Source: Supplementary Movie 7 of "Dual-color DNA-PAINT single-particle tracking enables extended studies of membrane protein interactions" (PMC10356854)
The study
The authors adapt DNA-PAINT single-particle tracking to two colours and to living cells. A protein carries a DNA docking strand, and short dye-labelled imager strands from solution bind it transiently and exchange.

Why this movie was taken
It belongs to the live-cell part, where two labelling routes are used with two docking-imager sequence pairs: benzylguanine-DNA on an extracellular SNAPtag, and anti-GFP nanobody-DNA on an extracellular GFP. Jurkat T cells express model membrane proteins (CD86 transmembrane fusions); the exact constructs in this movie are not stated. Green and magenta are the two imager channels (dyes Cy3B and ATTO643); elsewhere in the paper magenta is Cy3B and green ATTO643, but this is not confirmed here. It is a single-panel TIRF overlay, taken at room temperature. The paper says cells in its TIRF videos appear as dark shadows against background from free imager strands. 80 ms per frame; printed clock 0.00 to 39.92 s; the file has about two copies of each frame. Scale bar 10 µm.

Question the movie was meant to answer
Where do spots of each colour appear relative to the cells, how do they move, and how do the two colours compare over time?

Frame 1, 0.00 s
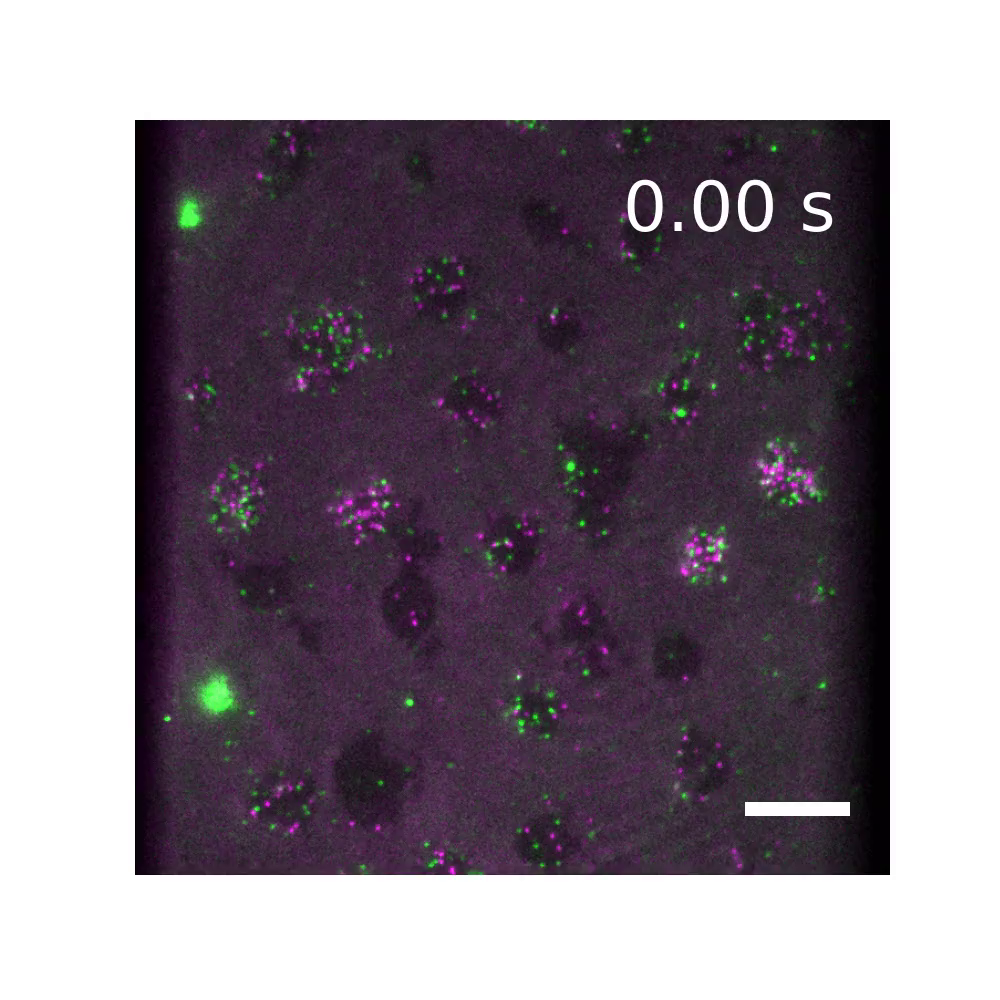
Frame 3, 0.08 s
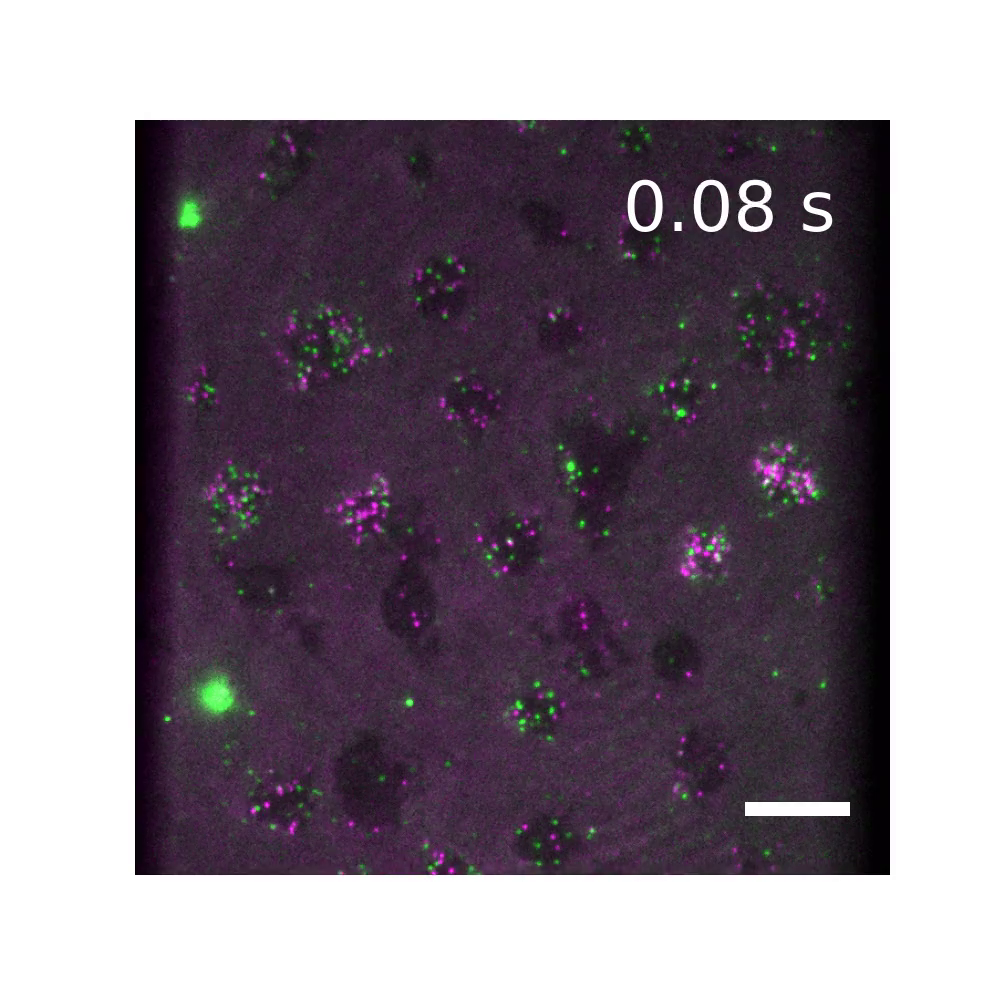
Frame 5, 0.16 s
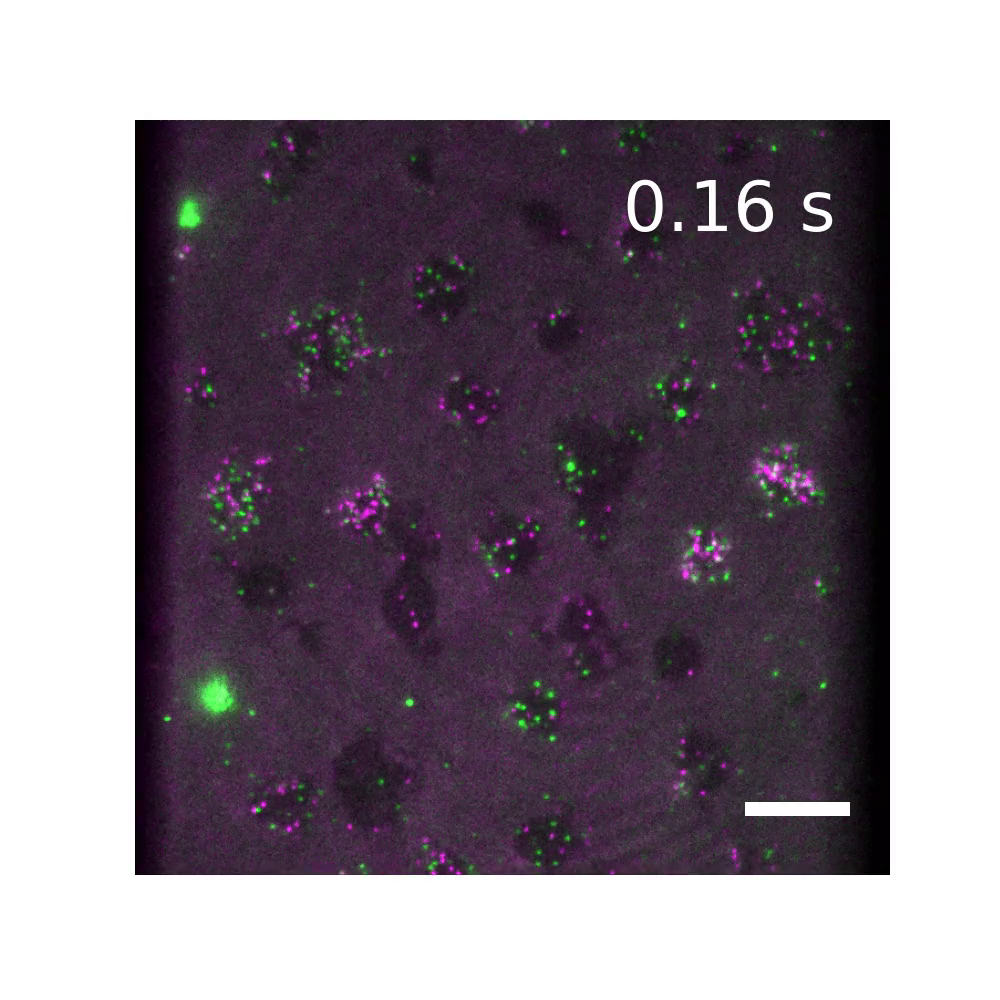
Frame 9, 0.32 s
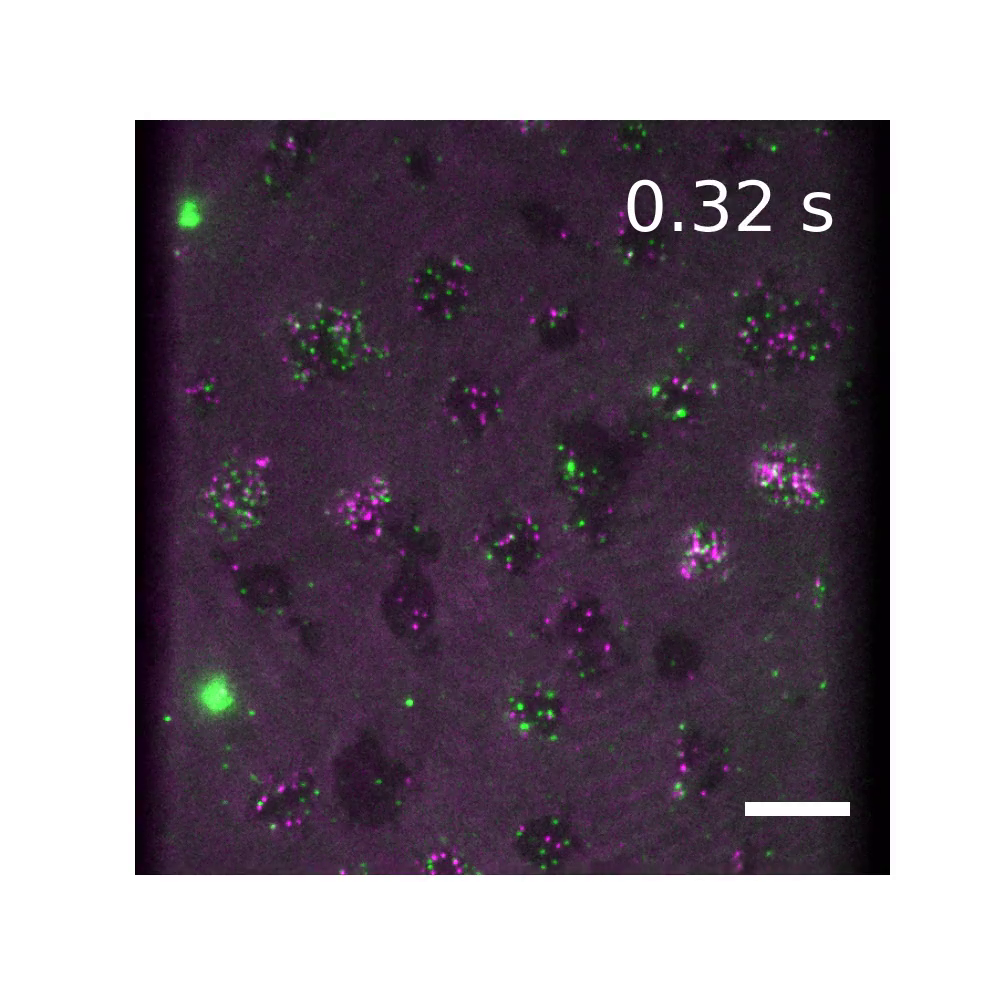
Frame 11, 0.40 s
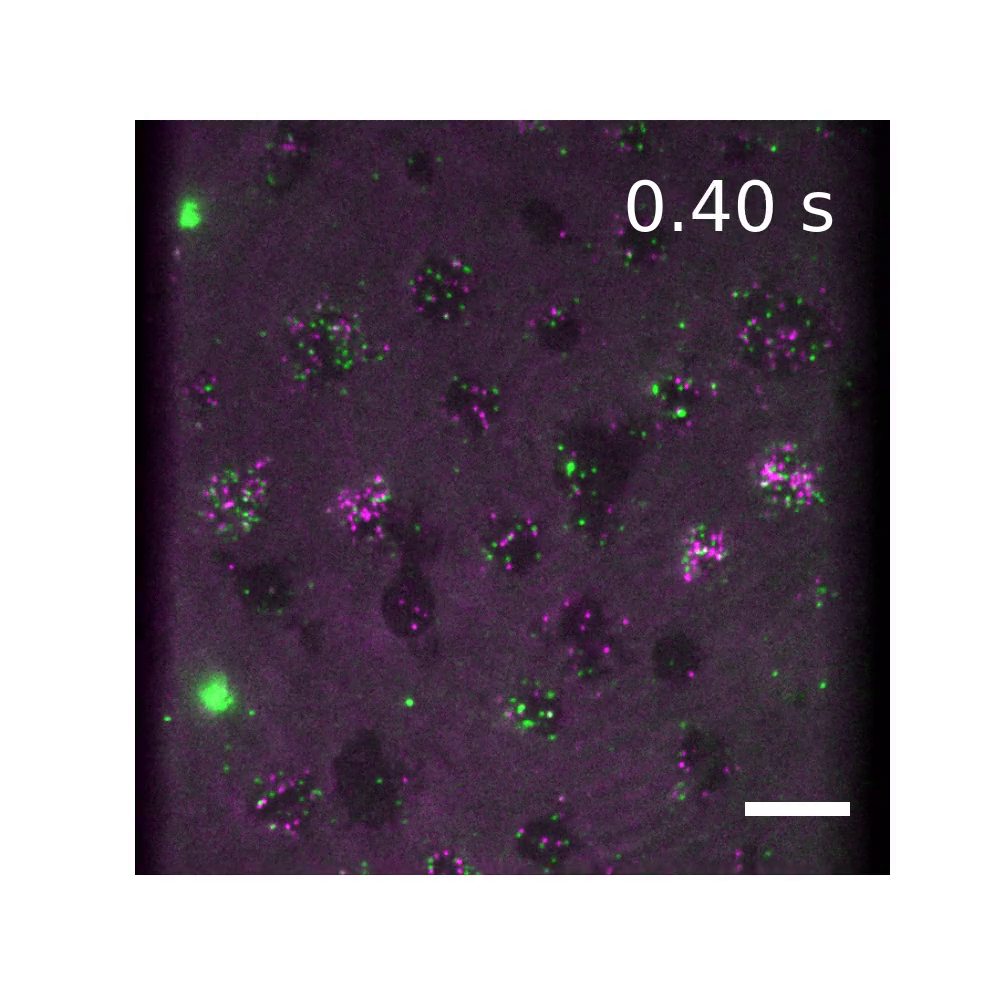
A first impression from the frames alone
Spots favour the rim of dark footprints, which may show where imager can reach. Frames: the round cell often shows a rim of spots around an emptier centre, for example near 0, 3.4, 8, 21.6 and 25 s, and the triangular cell is almost empty inside at first. Inference: with the measured median track near 0.6 s and spreading near 0.15 µm²/s, a protein that binds imager at the rim travels only about half a micrometre before losing it. Restricted imager entry would therefore produce a labelled rim even if the protein is uniform. Track maps under tight contacts would then report access as well as protein distribution, which would matter for anyone using this method on adherent cells. Spots well inside some dark footprints show that any exclusion is incomplete.

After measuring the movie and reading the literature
Edge-favouring spots appear in only some cells
In this movie most well-labelled cell footprints carry tracked membrane proteins about as densely in the middle as at the edge, and only 6 of 28 cell-and-colour cases show a clear edge excess, so restricted entry of the dye strands is not shown to be the cause.

What could not be tested comes first. This movie has no GFP channel, no covalent dye and no change of imager, so the cause of any rim cannot be settled here.

A DNA-PAINT label is seen only if a short dye strand reaches the protein. If strands could not get beneath the cell, the map would light up at the edge whatever the protein did. I outlined 14 dark footprints, removed stationary specks and counted spots against distance from the edge. Of 28 cell-and-colour cases, 6 are clearly edge-rich, 2 clearly centre-rich and 20 compatible with even. Among the 18 better-labelled cases only 1 is edge-rich: magenta in the named round cell, mildly (0.78). Just one of its five named moments is unusual. The triangular cell is even in magenta and edge-rich in green. An artificial one-micrometre access limit would have given a lower ratio than the measured interval in 18 of 18. Moving the outline outward turns the medians above 1, so weak leanings cannot be trusted.

Three indirect tests speak against imager starvation. Spots are brighter in the core in 25 of 28 cases, although closer contact may contribute. Two cells with equally dark centres differ at least tenfold in central label. Colours disagree in two cells. In Movie 4, where GFP is visible, spots divided by GFP are near even in 7 of 12 cases; the others scatter both ways.

Other measurements go the reader's way. Movie 5, one cell, has fewer mobile spots in its centre (about 0.6) and they are dimmer, but counting static spots removes the rim. Green tracks start slightly more than they end at the rim (1.14 +- 0.08) and less in the core (0.85 +- 0.09); magenta does not clearly follow. The 0.6-second argument fails because that length includes tracking breaks, whereas the paper reports a 31-second half-time. Yet long labels would also hide a mild access gradient (simulated ratio 0.89).

The source paper already states that imager diffusion under cells is restricted, and its Supplementary Fig. 16 maps track density over 400 s: filled, patchy and thin at the margin. A later CD86 study found even tracks with exchangeable labels and border-rich tracks with covalent ones.

Verdict: a rim is seen in a minority of mostly sparse cases. Imager access as its cause is untested directly and not supported by the indirect tests. Known concern, low priority.

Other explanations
(1) Restricted imager entry makes the rim (about 15%). FOR: the authors infer restricted imager diffusion; Movie 5 mobile-spot rim and inward dimming; green tracks start more than they end at the rim (449/395 = 1.14 +- 0.08) and less in the core (187/219 = 0.85 +- 0.09), the direction of simulated access models (1.03-1.10 and 0.80-0.96); one Movie 4 cell has Cy3B/GFP 0.37. AGAINST: magenta shows no clear asymmetry (0.97 +- 0.06, 0.93 +- 0.08); points a-f. The 0.6 s track length is reproduced (0.56 s, D 0.16) but includes link breaks; the paper gives a 31 s half-time. A simulated 20 s label with a 1 um access limit gives only 0.89, so long labels would hide a mild gradient: it is not excluded.
(2) Protein really enriched at the edge, or excluded from tight centres (about 10%). In Movie 4, GFP is brighter inside in 6 of 6 cells, partly edge blur; no GFP in Movies 5 or 7.
(3) Neighbour spill, filopodia or the upward-curving edge (about 10%). Cell 14 abuts a bright cell; spots lie outside many shadows. Untested separately.

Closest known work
Nearest opened: PMC10356854 (source): same assay, same restricted-imager idea, and a track-density map; no edge-distance or GFP-normalised analysis. Next, PMC11701368 (opened): exchangeable Halo ligands on CD86 give homogeneous tracks, while covalent label gives more tracks at the cell border through bleaching and refill. Its tag and probe differ, and it shows that a covalent-dye rim would not refute access. PMC7091464 (opened): size-dependent exclusion and edge barriers for quantum dots under T cells; much larger probes. PMC8295357 (opened): original in vitro method, no cells. PMC4248232 (not opened, abstract): synapse excludes large dextrans, those of 4 nm or less pass. Left as new: only edge-depth counts for 14 footprints here, mostly null.

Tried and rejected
Raw starts per spot fall inward (about 0.075 to 0.04) but edge noise inflates starts, so starts were compared with ends. Net inward track shift: R 0.005 +- 0.011, G 0.027 +- 0.010 um, tiny and edge-biased. Splitting starts/ends by dense or sparse cells, rim then core: dense R 480/489, 183/211; dense G 425/389, 155/179; sparse R 304/304, 88/79; sparse G 212/191, 36/44: weak, same direction in green. Movie 4 cases outside 0.89-1.23 after GFP division: fibronectin cell 2.76 and 2.23, sparse fibronectin cell 0 and 0, small cut cell Cy3B 0.37; fibronectin has high nonspecific binding. BSA, PLL and DSPE-RGD panels not measured. Very bright cells without a shadow could not be segmented.

